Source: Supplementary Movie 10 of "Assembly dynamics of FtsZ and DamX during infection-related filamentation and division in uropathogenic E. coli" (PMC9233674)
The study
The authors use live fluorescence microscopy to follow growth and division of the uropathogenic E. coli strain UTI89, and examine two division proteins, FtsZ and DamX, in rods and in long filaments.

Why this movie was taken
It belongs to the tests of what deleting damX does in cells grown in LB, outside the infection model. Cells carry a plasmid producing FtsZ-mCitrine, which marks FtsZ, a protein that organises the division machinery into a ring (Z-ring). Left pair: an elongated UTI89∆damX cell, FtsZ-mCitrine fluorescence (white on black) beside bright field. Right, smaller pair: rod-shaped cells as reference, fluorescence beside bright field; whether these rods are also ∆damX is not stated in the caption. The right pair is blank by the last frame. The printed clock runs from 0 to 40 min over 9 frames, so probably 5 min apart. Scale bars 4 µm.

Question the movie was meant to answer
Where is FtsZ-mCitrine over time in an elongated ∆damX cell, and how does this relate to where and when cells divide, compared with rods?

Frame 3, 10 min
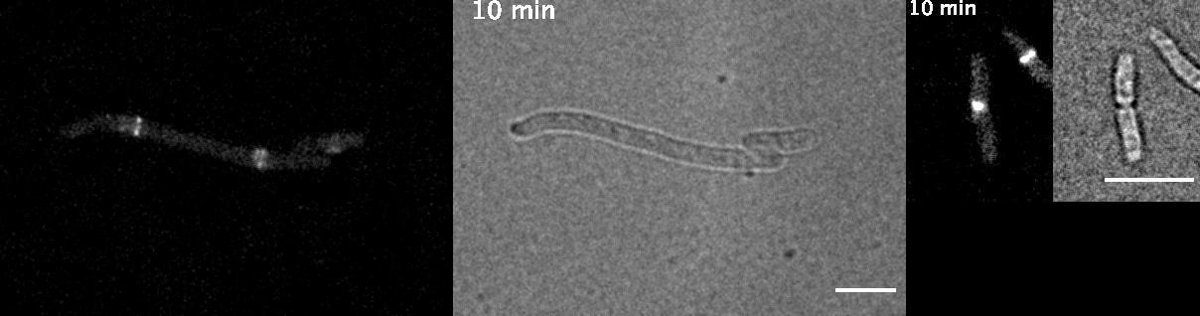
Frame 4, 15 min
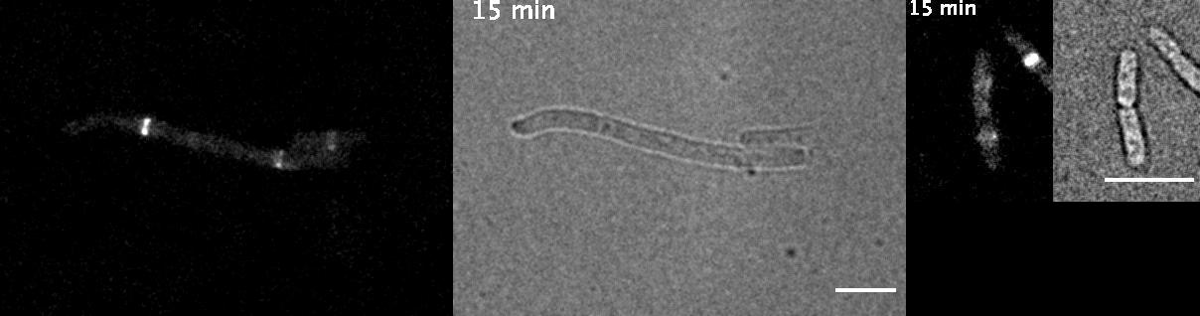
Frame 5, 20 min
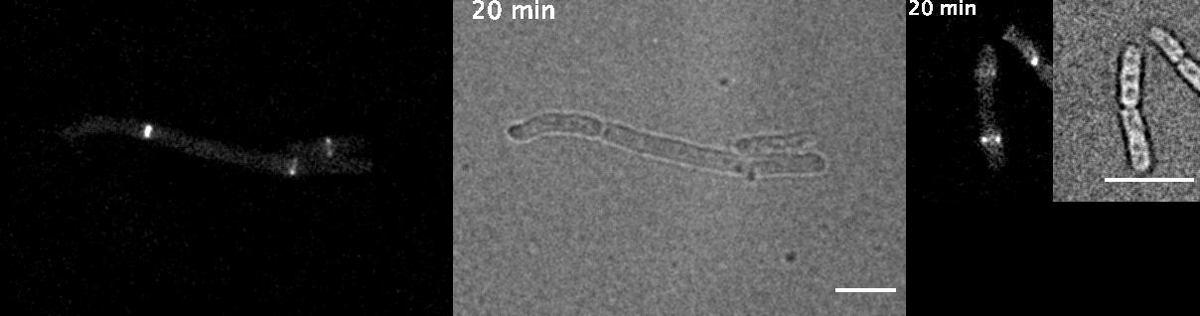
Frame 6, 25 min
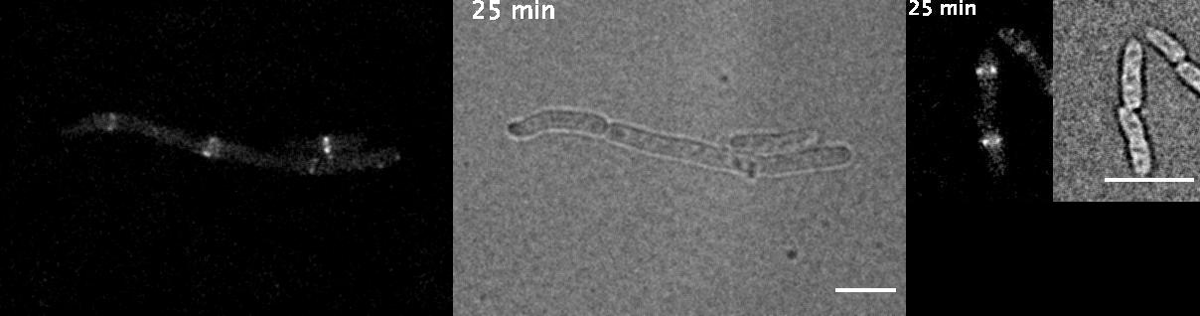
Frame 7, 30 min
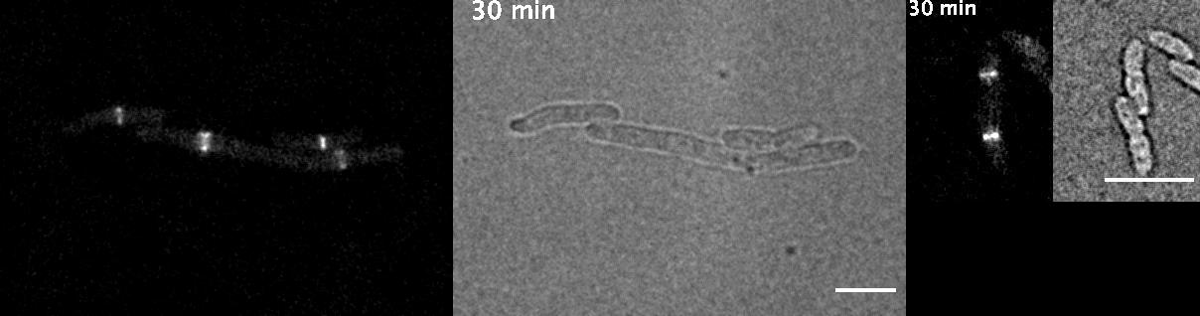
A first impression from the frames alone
The filament seems to renew itself: it sheds one end cell, returns to about the same length and lays rings at one quarter and three quarters, skipping the middle. The long unit is about 18 µm when first seen free of the first end cell (10 min) and again about 18 µm when free of the second (30 min). Both times its two FtsZ bands lie near one quarter and three quarters, about 5 µm from each pole, with no band at the centre. In between it grows to about 23 µm and cuts at only one of the two sites. At 40 min it is back to about 21-22 µm with one quarter-site ring starting to constrict. The first two releases came from opposite ends. In this case shedding roughly balances growth, so the filament does not shorten but buds off short cells. Quarter-site use is known in other E. coli filaments and is attributed to Min waves; near-constant length with only one of a symmetric pair completing is the less expected part. It depends on the bend region not hiding a division, and covers only two cycles.

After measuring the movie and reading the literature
Long mutant cell sheds end cells, stays long
One long E. coli cell lacking DamX cut off an end cell and 20 minutes later was about as long as before, with division rings again near one quarter and three quarters, but the only other long mutant filament available grew longer each round and once cut at both ends, so the constant length looks like a chance balance of growth and shedding.

What limits this finding comes first: it is one cell with one complete interval, the second delta-damX filament does not keep its length, and the membrane dye needed to rule out a division at the bend is not available.

Within that limit the observation is real. The unit freed from the first end cell is 18.7 um at 10 min; freed from the second it is 18.3 um at 30 min. FtsZ rings lie at 0.29/0.75 and 0.26/0.76, with only background at the centre; retracing with jitter moves lengths by 0.2-0.3 um. Lengths at 15/35 and 20/40 min match too. The maximum before the cut is 21.5 um, not 23. The centre is not always skipped: at 0 min a bright ring sits near the middle of the parent (about 0.46) and then vanishes, and a weak band passes the centre at 15 min.

The bend narrows as much as a known septum, but a fixed particle and a neighbour overlap it. A division there would need two parts growing 43% and 16% in the same time. One cell is favoured, not proven.

The unit grows 1.48-fold in 20 min and keeps 0.71 after the cut, giving 1.05. No length control is required. The only other long delta-damX filament (Movie 9) separates the claims. Its three measured cuts are off-centre (0.24, 0.27, 0.80) and no central cut is seen, but its length just after division rises from 13.6 to 16.3 um, and the length with a visible septum rises from 16.7 to 20.5-22.4 um. At the start both ends carry septa, so one end per round holds in 3 of 4 rounds. Shorter elongated delta-damX cells there divide near the middle, as expected if site choice depends on length. Movie 7, DamX-positive, cuts both ends and shortens from about 36 to 22 um, but it is longer and infection-derived, so no effect of DamX follows.

The source shows three frames of this cell for a vanishing ring (Fig. 4g). It reports end pinching, 15-21 min intervals and 0.0187/min elongation in wild-type filaments, unstable Z-rings, and DamX rings at quarter and half positions. Supplementary Fig. 5 gives delta-damX lengths and growth only.

What is left is a small new case: FtsZ at paired quarter sites in one delta-damX cell. Cause is untested. Many tracked delta-damX and length-matched DamX-positive filaments in rich medium, with a membrane dye, would decide it.

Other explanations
1) Regulated length or adder at steady state: main movie fits (about 7 um added, about 6.2 um shed in one interval); SM9 rising length is against a fixed length, but an adder approaching steady state is not excluded by two filaments. About 15%.
2) Hidden division at the bend at about 20-25 min, making two cells: for, narrowing and dark spots; the first-cycle right ring is near the bend at 20 min. Against, a fixed particle and an overlapping neighbour lie there; the cell slides past the particle (bend at 0.88, 0.81, 0.77 at 10-20 min; less clearly 0.59-0.64 at 25-40 min); the two parts would grow 43% and 16% in 15 min; ring positions (0.40 and about 0.31 of the parts at 40 min) fit one unit (0.26/0.75) better. About 10-15%, not excluded.
3) Chance of when release was noticed: three phases match, against; but one interval only.
4) Focus, bleaching: affects intensities, not positions.

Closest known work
Nearest opened: PMC9233674 (source). Same: end pinching, similar intervals and rates, 1/4-1/2-3/4 ring sites, unstable FtsZ rings. Differs: those statistics are from DamX-positive infection filaments and site fractions are for DamX. Left as new: FtsZ at paired quarter sites after two releases in one delta-damX cell, and mother length per round in two delta-damX filaments.
PMC4981707 (passages opened): damX deletion stops infection filamentation; passages read give no site fractions.
PMC5061873 (passages opened): FtsZ-deprived filaments reactivate their septation sites after FtsZ returns, with Min and nucleoid occlusion proposed for site choice; differs in that here usually one end site completes per round.
PMC11613459 (abstract only): Min gradient steepens as cells elongate.
From memory, not found and not read: Wehrens et al. 2018, 'Size laws and division ring dynamics in filamentous E. coli', recalled as length-dependent sites and adder behaviour. If recalled correctly it would leave little new.

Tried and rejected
Width and fluorescence dip as a septum test at the bend: inconclusive. My earlier statement that only one of a pair ever completes: narrowed after seeing both ends septate in SM9 at 0-5 min. The steady-versus-flickering ring idea: downgraded, since dimming background and one cell cannot carry it. DamX effect from SM7/SM11 comparison: rejected as unmatched. Seven further literature searches found no direct open match beyond those named (a check found PMC4981707).

